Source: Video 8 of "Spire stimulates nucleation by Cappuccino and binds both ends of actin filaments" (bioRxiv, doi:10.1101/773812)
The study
The authors ask how two Drosophila actin nucleators, Spire and the formin Cappuccino, work together. They attach the N-terminal half of Spire (SpirNT) to beads and watch purified actin by TIRF microscopy. There are no cells in this movie.

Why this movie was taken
To tell the two ends of a filament apart near SpirNT beads, without Cappuccino. Beads 100 nm across (apparently colourless, so not directly visible) sit on the coverslip. Actin filaments were first grown from Cy3B-actin (green) and stabilised with phalloidin; then 600 nM actin, 20% Oregon Green-labelled (shown magenta), and 300 nM S. pombe profilin were flowed in. Green is the older seed; magenta is actin added later. These conditions strongly inhibit pointed-end growth, so magenta extensions on green seeds mark barbed ends. A title card opens the movie; then there is one panel. The legend mentions a white arrow for the tracked filament and triangles for events. The clock, apparently min:s, reads 10:00 at the end; frame interval not stated. Scale bar 10 µm.

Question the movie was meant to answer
Do filaments interact with SpirNT beads, and if so, by which end and with what effect on growth?

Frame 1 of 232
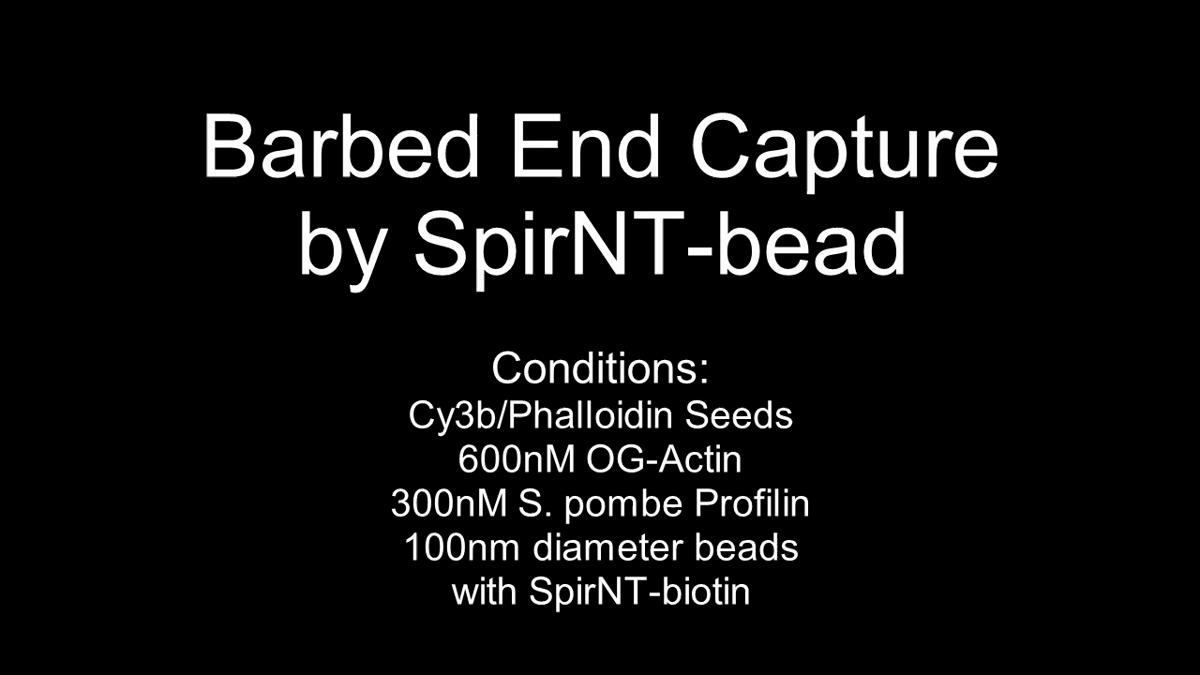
The system is purified actin choosing where to grow in the presence of Spire. An actin filament is polar: its barbed end normally elongates fast and its pointed end slowly. Profilin sharpens the difference, because actin monomers bound to it can still join barbed ends but hardly join pointed ends. Each Cy3B-labelled, phalloidin-stabilised seed should therefore gain Oregon Green actin mainly at its barbed end, so the newer segment reports polarity.

SpirNT carries the KIND domain, which binds Cappuccino's tail, and four actin-binding WH2 domains. In other work these WH2 domains gather monomers into nuclei, and Spire has been reported to associate with either filament end. Here SpirNT is displayed on beads through biotin, without Cappuccino, so any effect on filaments would come from Spire alone.

The beads cannot be seen directly, so capture must be inferred from an end that becomes held in place while the rest of the filament still moves. A bead holding the pointed end should leave the barbed end free to elongate; one holding the barbed end could stall growth, or let subunits insert at the bead and make the filament buckle.

This frame is only the title card: it lists the reagents and announces barbed-end capture, which is the authors' conclusion. No filament is visible yet, so the starting state is unknown.

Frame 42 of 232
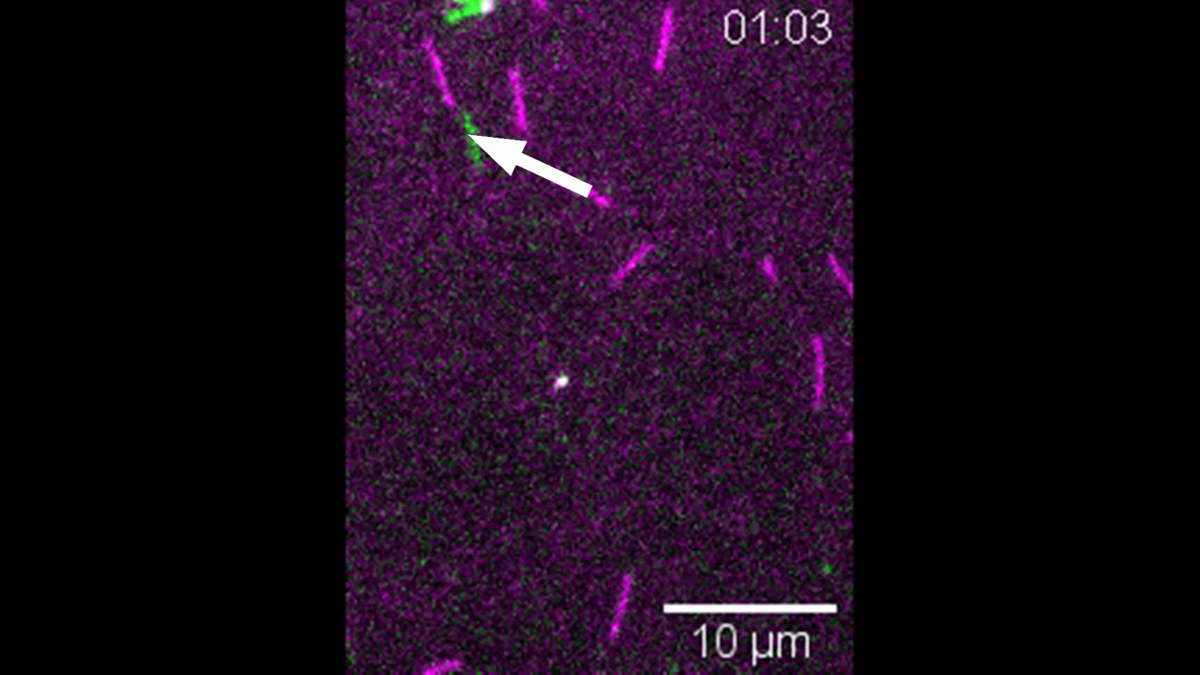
Actin is elongating in one direction from the tracked seed. The Cy3B seed, about 3 µm long, is in line with a roughly 4 µm Oregon Green segment at one end, and its other end shows no visible addition. If the two are one filament, as their alignment suggests despite a small gap at the junction, the barbed end is the far tip of the new segment and the pointed end is the bare seed tip.

At 600 nM actin, published rate constants predict about 1 µm of barbed-end growth per minute, so 4 µm by 01:03 suggests that growth began before the clock started.

Most other filaments carry only new actin, many of them 3–4 µm long. They probably nucleated in solution or on SpirNT's WH2 domains, or grew from seeds too dim to see; without a seed, their polarity cannot be read.

One still cannot show whether either end of the tracked filament is held, so capture remains untested here.

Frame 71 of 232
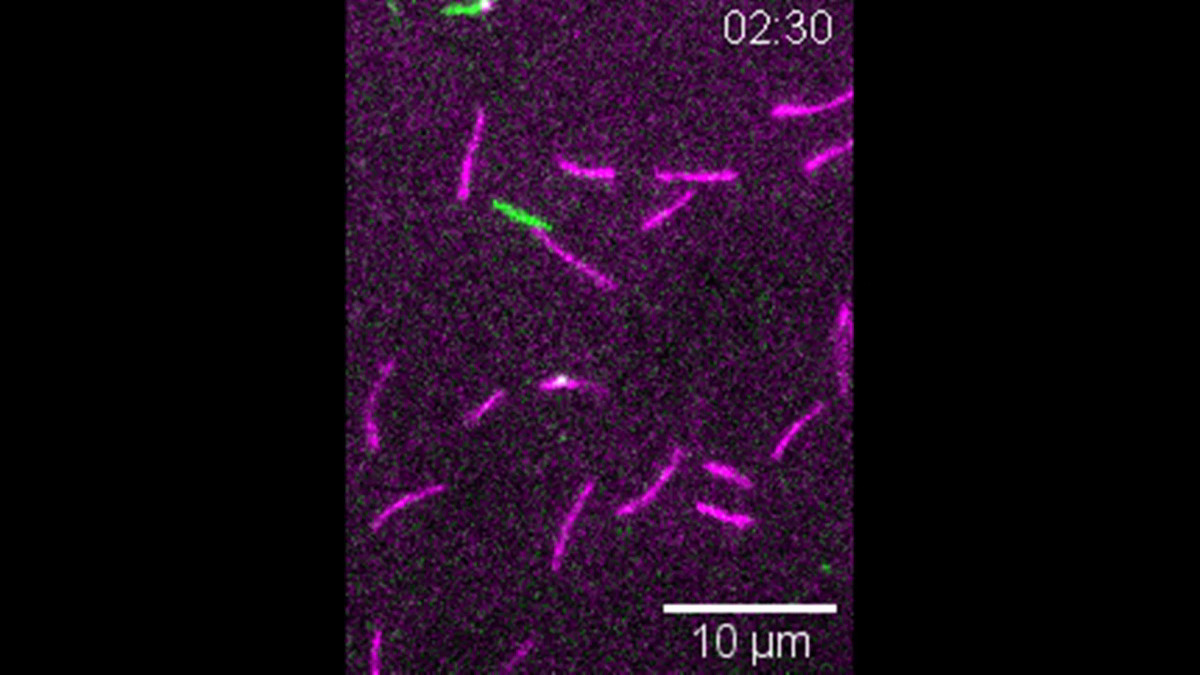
The tracked filament is still diffusing freely while its barbed end elongates, so no SpirNT bead has visibly captured it yet. Its Cy3B seed and Oregon Green segment travel and turn together, with neither end acting as a pivot. That shared motion supports a single filament. The gap between them opens and closes, which probably reflects movement between the two colour exposures rather than breakage.

The seed stays at about 3–3.5 µm while the new segment lengthens from about 4 to 5.5 µm in 87 s. This is roughly 1 µm per minute, the rate expected for a free barbed end using profilin-actin. The bare pointed end adds nothing detectable, as profilin should ensure.

Lower in the field, the immobile dual-labelled spot behaves like a SpirNT bead that starts and holds a filament. It is bare at 01:03, carries a stub about 1 µm long by 01:15, and the stub grows to about 2.7 µm by 02:09 while its base stays on the spot and its tip swings. Growth at a free-end rate suggests that the barbed end points outward and that the bead holds the pointed end, although no seed marks the polarity. By about 02:18 the filament has come off the spot, so the hold is temporary.

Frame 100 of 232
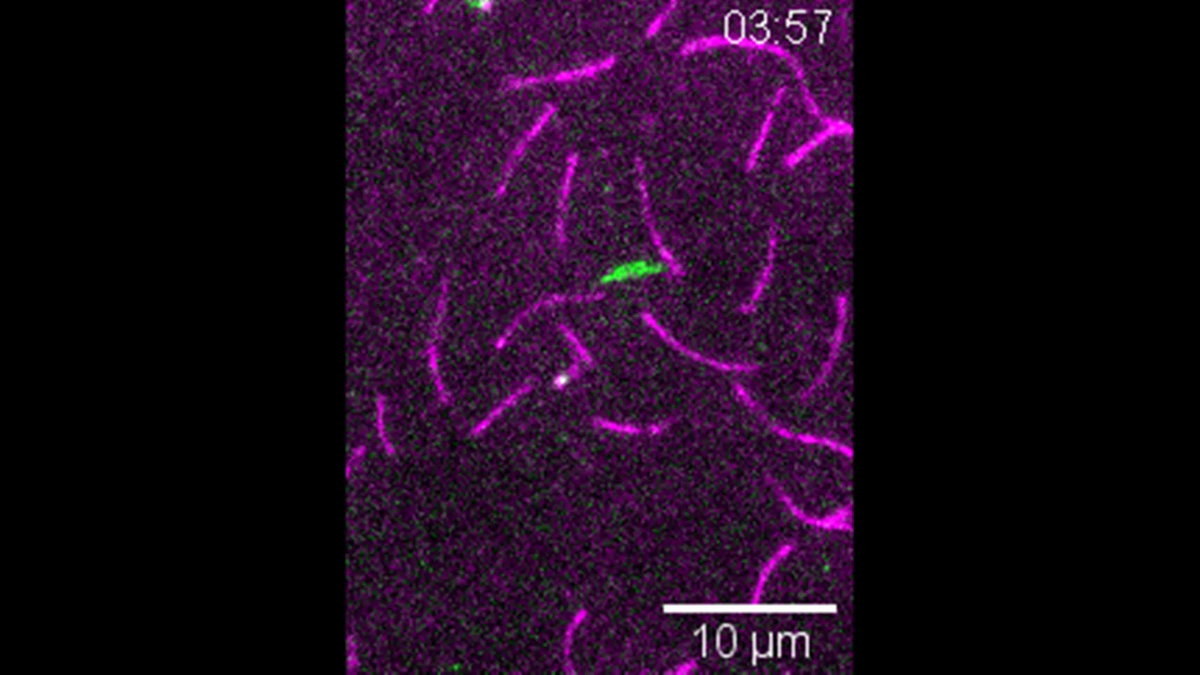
The tracked filament is still uncaptured and its barbed end is still adding actin. The Oregon Green segment has lengthened from about 5.5 to 7 µm in 87 s, still near 1 µm per minute, while the seed remains near 3.5 µm. Both parts drift and turn, with neither end held. The longer new segment now bends visibly, as expected of thermally fluctuating actin at this length. Other filaments cross the seed and move off, probably chance encounters.

The immobile dual-labelled spot stands without a stub of its own from about 02:36 to 03:15, with filaments only passing close by. A faint new protrusion appears beside it from about 03:21, and by 03:48 a stub about 1 µm long sits on it. This second filament starting at the same place makes a nucleating SpirNT bead likelier than a chance tether.

The Cy3B seed at the upper edge is also held. It swings around one end fixed at another dual-labelled spot, and its free end gains no detectable Oregon Green actin. A free barbed end should have grown, so the held end may be barbed and stalled. However, the spot could be an aggregate, and the cropped edge hides part of the scene.

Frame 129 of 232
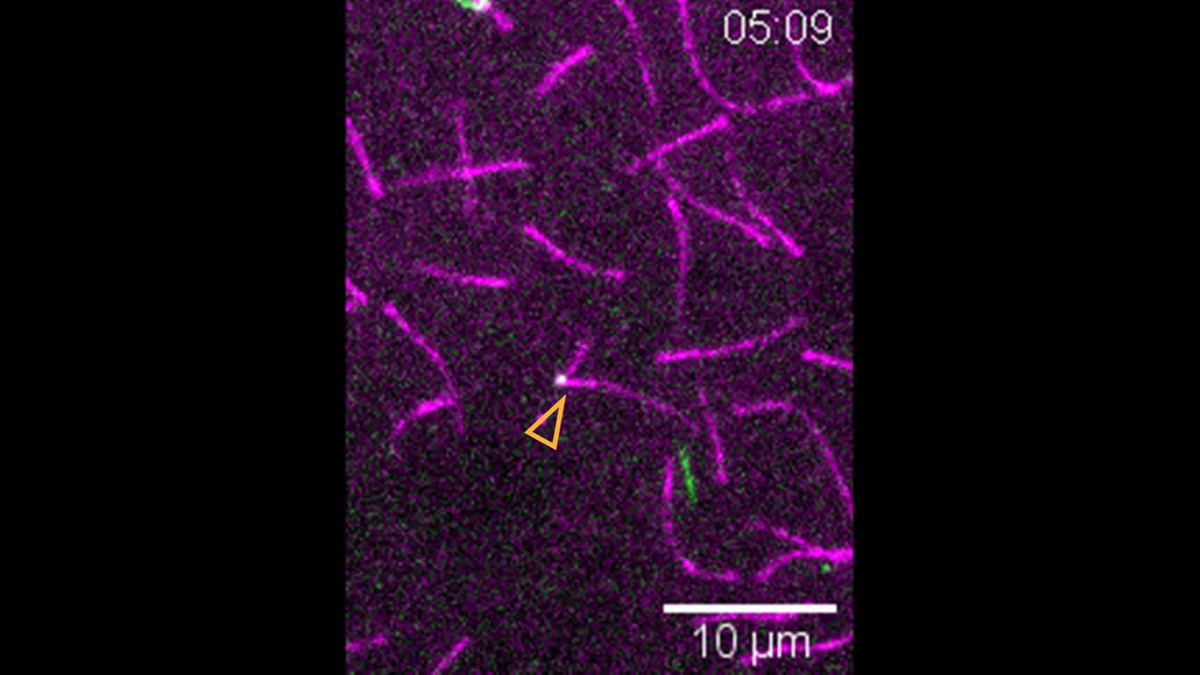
The tracked filament has apparently been captured by its barbed end. From about 04:12 to 04:54 its Oregon Green segment drifted beside or across the immobile dual-labelled spot without being held there. By 05:00 the segment's far tip, the growing end, lies on the spot, which the authors' triangle marks. At 05:09 the tip is still there, while the filament has straightened and the pointed-end seed has swung round. One end pivoting while the other sweeps suggests a tether; the spot is probably a SpirNT bead, or cluster of beads, carrying actin. SpirNT's WH2 domains could grip the terminal subunits, but a few seconds cannot exclude chance overlap.

The segment is about 9 µm long, consistent with free growth until contact. Whether growth now stops must be judged from later lengths.

The stub at the same spot has meanwhile kept growing, from about 1 µm at 03:48 to 1.7 µm at 04:15 and 2.8 µm at 05:03, with its base fixed throughout. Elongation at more than 1 µm per minute means that its barbed end is free and probably points outward, so the bead would hold its pointed end. One site therefore seems to hold a pointed end and a barbed end at the same time.

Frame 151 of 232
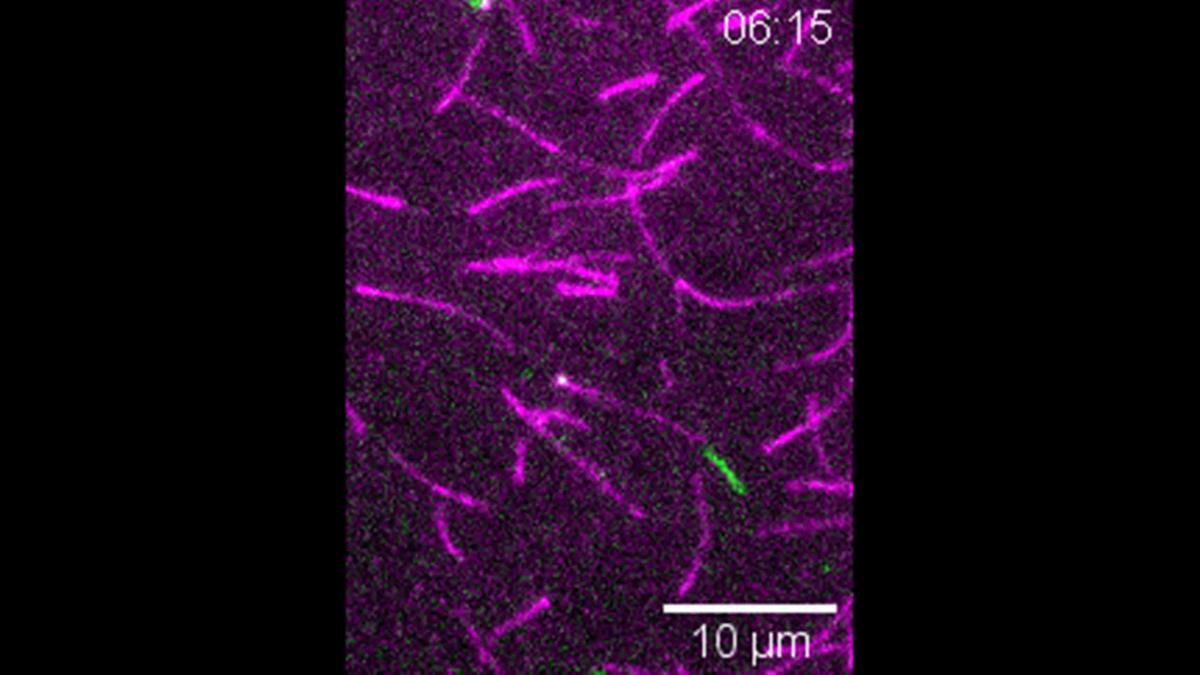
The tracked filament remains held by its barbed end, making capture much more convincing than chance overlap. For 66 s the tip of its Oregon Green segment stays on the dual-labelled spot while the Cy3B seed swings about it, so the seed's free end is the pointed end.

Growth at the captured end has probably stalled. The segment scatters between about 9 and 10 µm with no upward trend, where free growth would have added 1.1–1.4 µm. Bending makes slow addition hard to exclude. The filament neither buckles progressively nor loops out, so there is no clear insertion at the bead. SpirNT's WH2 domains probably grip terminal subunits and block profilin-actin, as reported for mammalian Nt-Spire in solution (PMC3934834).

The short filament on the same spot is an internal control. It lengthens from about 2.8 to 4.1 µm by 06:03, about 1.3 µm per minute, so free barbed ends are still growing in this mixture while the captured one is not. Its base stays on the spot, so the bead probably holds its pointed end. It comes loose between 06:06 and 06:09, so that hold is reversible too.

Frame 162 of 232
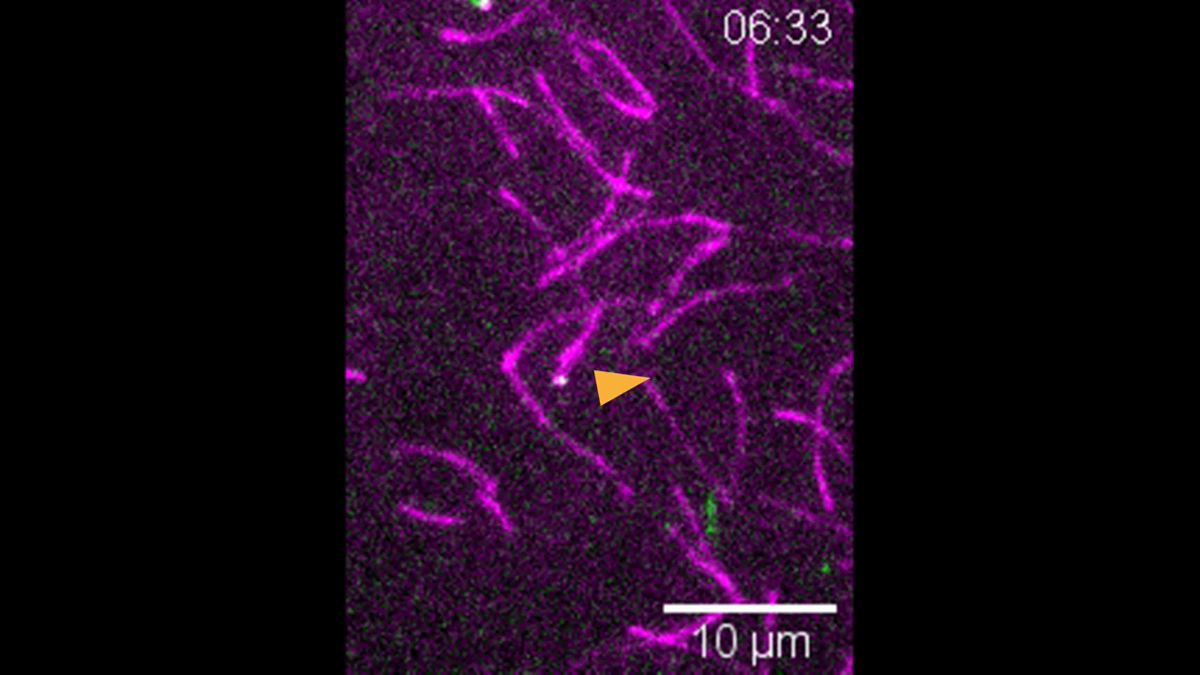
The bead has let go of the tracked filament's barbed end, so SpirNT's hold is reversible even without Cappuccino to displace it. The tip of the Oregon Green segment is still on the spot at 06:21. At 06:24 the spot stands bare, by 06:27 the tip is about 2 µm away, and by 06:33 it is several µm off with the seed still in line, while the spot stays fixed. The end was therefore held for roughly 80–90 s, close to the mean of about 100 s implied by the 0.01 per second at which mammalian Nt-Spire leaves barbed ends in solution (PMC3934834). Probably the WH2 domains lost their grip on the terminal subunits; severing very close to the bead is possible, but no obvious stub remains.

The freed segment measures about 7.5–8.5 µm, against about 9 µm while held, more likely from out-of-plane tilt than from lost actin. Whether the freed end now resumes elongation is the test of reversible capping.

A short, bright filament touches the spot at 06:33, either newly bound or passing.

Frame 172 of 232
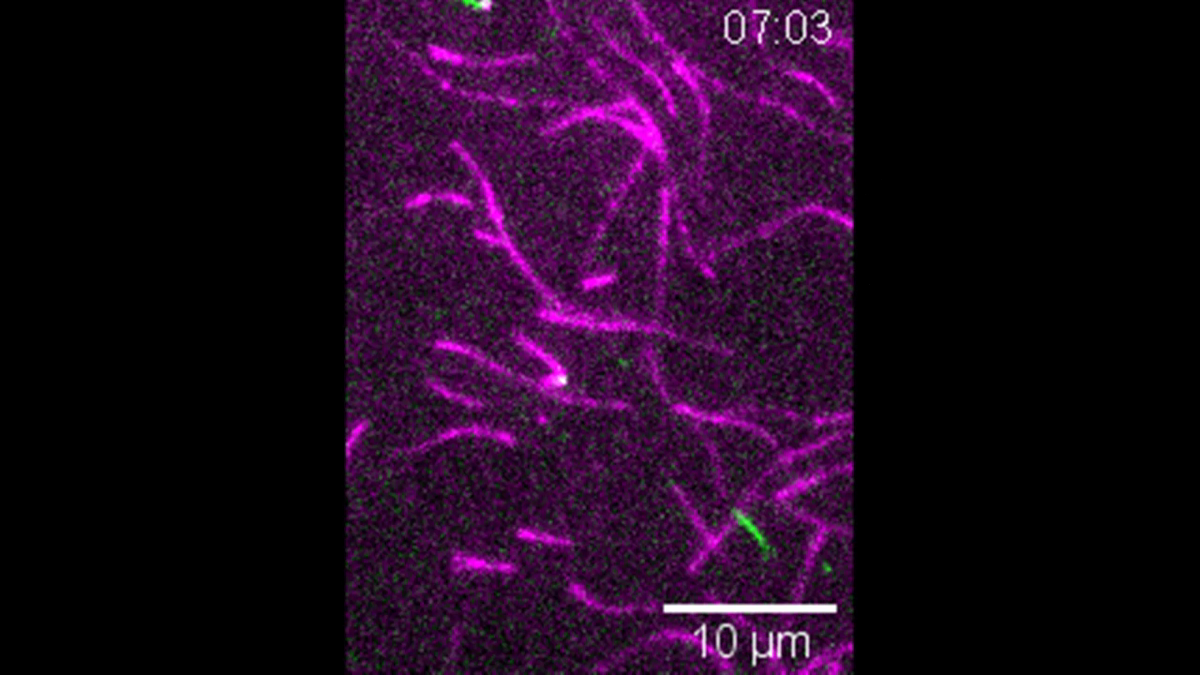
The freed tracked filament diffuses away with its barbed end open again, while the bead holds another filament, so the site remains able to bind actin after release. The Cy3B seed wanders several µm from the dual-labelled spot and the pair does not return. At 06:48, when the filament lies flatter, its Oregon Green segment is about 9 µm, close to its length while held. The shorter values just after release were therefore probably tilt, not lost actin. By 07:03 other filaments cross it, and renewed barbed-end growth cannot yet be judged.

The short filament left undecided at 06:33 now looks bound. From 06:42 to 07:03 a filament, probably the same one, keeps one end on the spot while its other end swings. It stays near 3.5–4 µm, but free growth would add only about 0.4 µm in that time, so this does not establish stalling. Without a seed, the held end is unknown; SpirNT probably has spare WH2 domains, though an actin aggregate could also hold it.

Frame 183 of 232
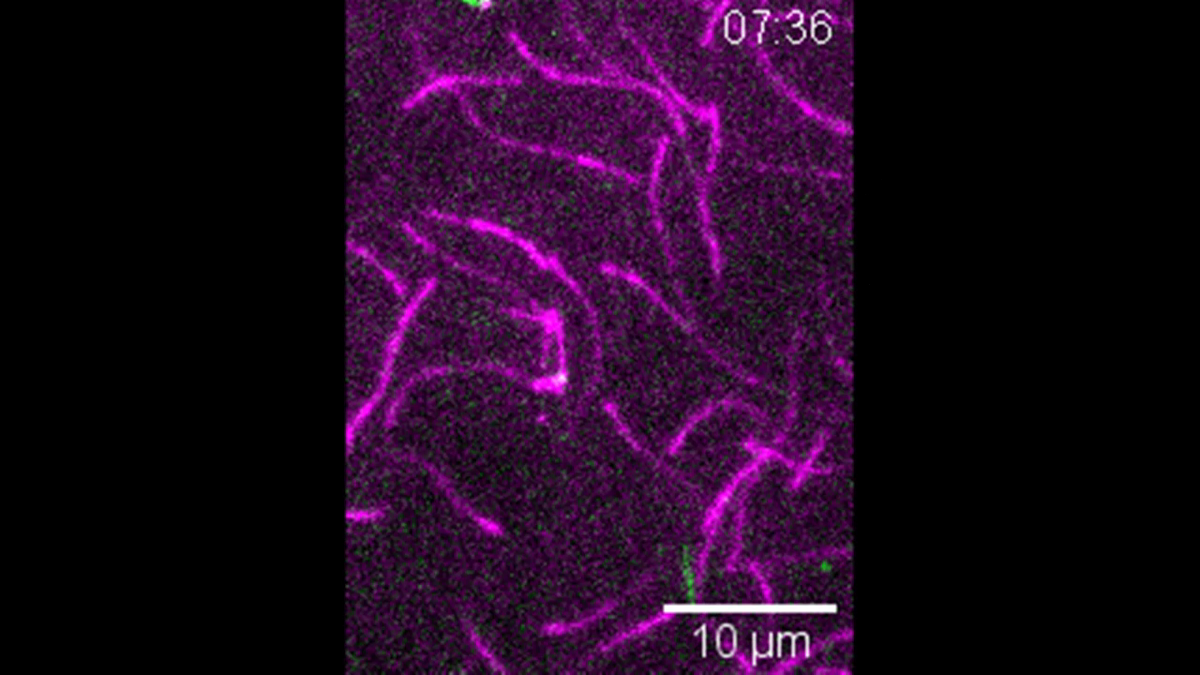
The bead keeps its grip on the second filament, so the site that let go of the tracked filament is still holding actin more than half a minute later. One end stays on the dual-labelled spot while the rest swings and bends. About 4 µm belongs to it: it measures 4.1 µm at 07:12, and the much longer outlines at 07:21–07:24 and the sharp turn at 07:36 come from other filaments lying across its tip. Free growth since 06:42 would have added about 1 µm, so its free end is probably not a growing barbed end, although the overlaps limit this.

A stub of new actin also persists at the spot in a steady direction, about 1.4 µm long at 07:15. The bare spot at 06:24 and the stub's short length suggest a new filament nucleated there by SpirNT's WH2 domains, as twice before, though capture of a fragment is possible.

The released seed keeps wandering some distance away, dimmer at 07:36, probably as it tilts out of the TIRF field. At 07:33 a faint Oregon Green filament leads from it to a distinctly brighter tip and measures about 10.3 µm, against about 9 µm while held. Less-bleached, recently added actin would make the growing end brighter, so the freed barbed end has probably resumed growth.

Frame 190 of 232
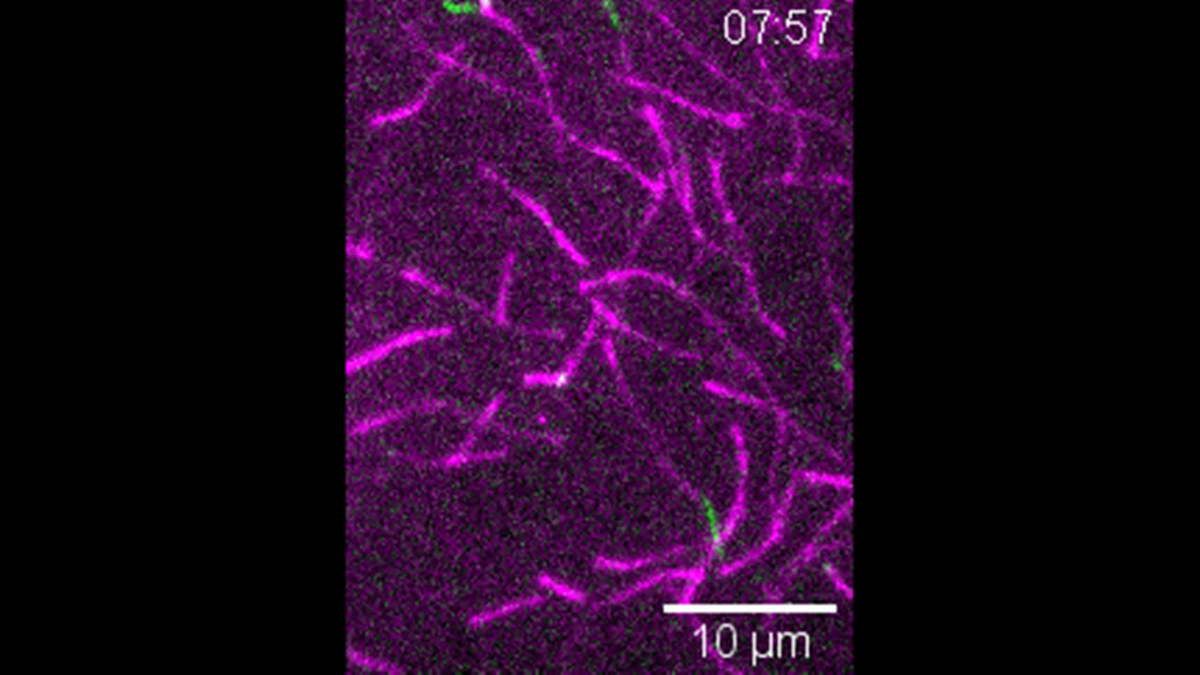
The tracked filament has resumed growth at its barbed end since release. A faint Oregon Green filament runs from one end of its Cy3B seed through most of this interval and moves with it. It measures about 10 µm at 07:39–07:45 and about 11 µm by 07:57, against about 9 µm while held, and its outer few µm are brighter than the part next to the seed. Free growth would add about 1.6–2 µm since release, so the end was reversibly capped. Crossing filaments near the seed leave roughly 1 µm of uncertainty.

The bead still holds the second filament, which swings about the dual-labelled spot at about 4 µm. Free growth since 06:42 would have added over 1 µm, so it too is probably stalled by its barbed end, but without a seed that is inference.

The stub on the same spot does grow, from about 1.4 µm at 07:15 to 2.0 µm at 07:42 and 2.2 µm at 07:57. That is about the free rate, so its barbed end is probably outward and its pointed end held, while its neighbour on the same bead stays constant.

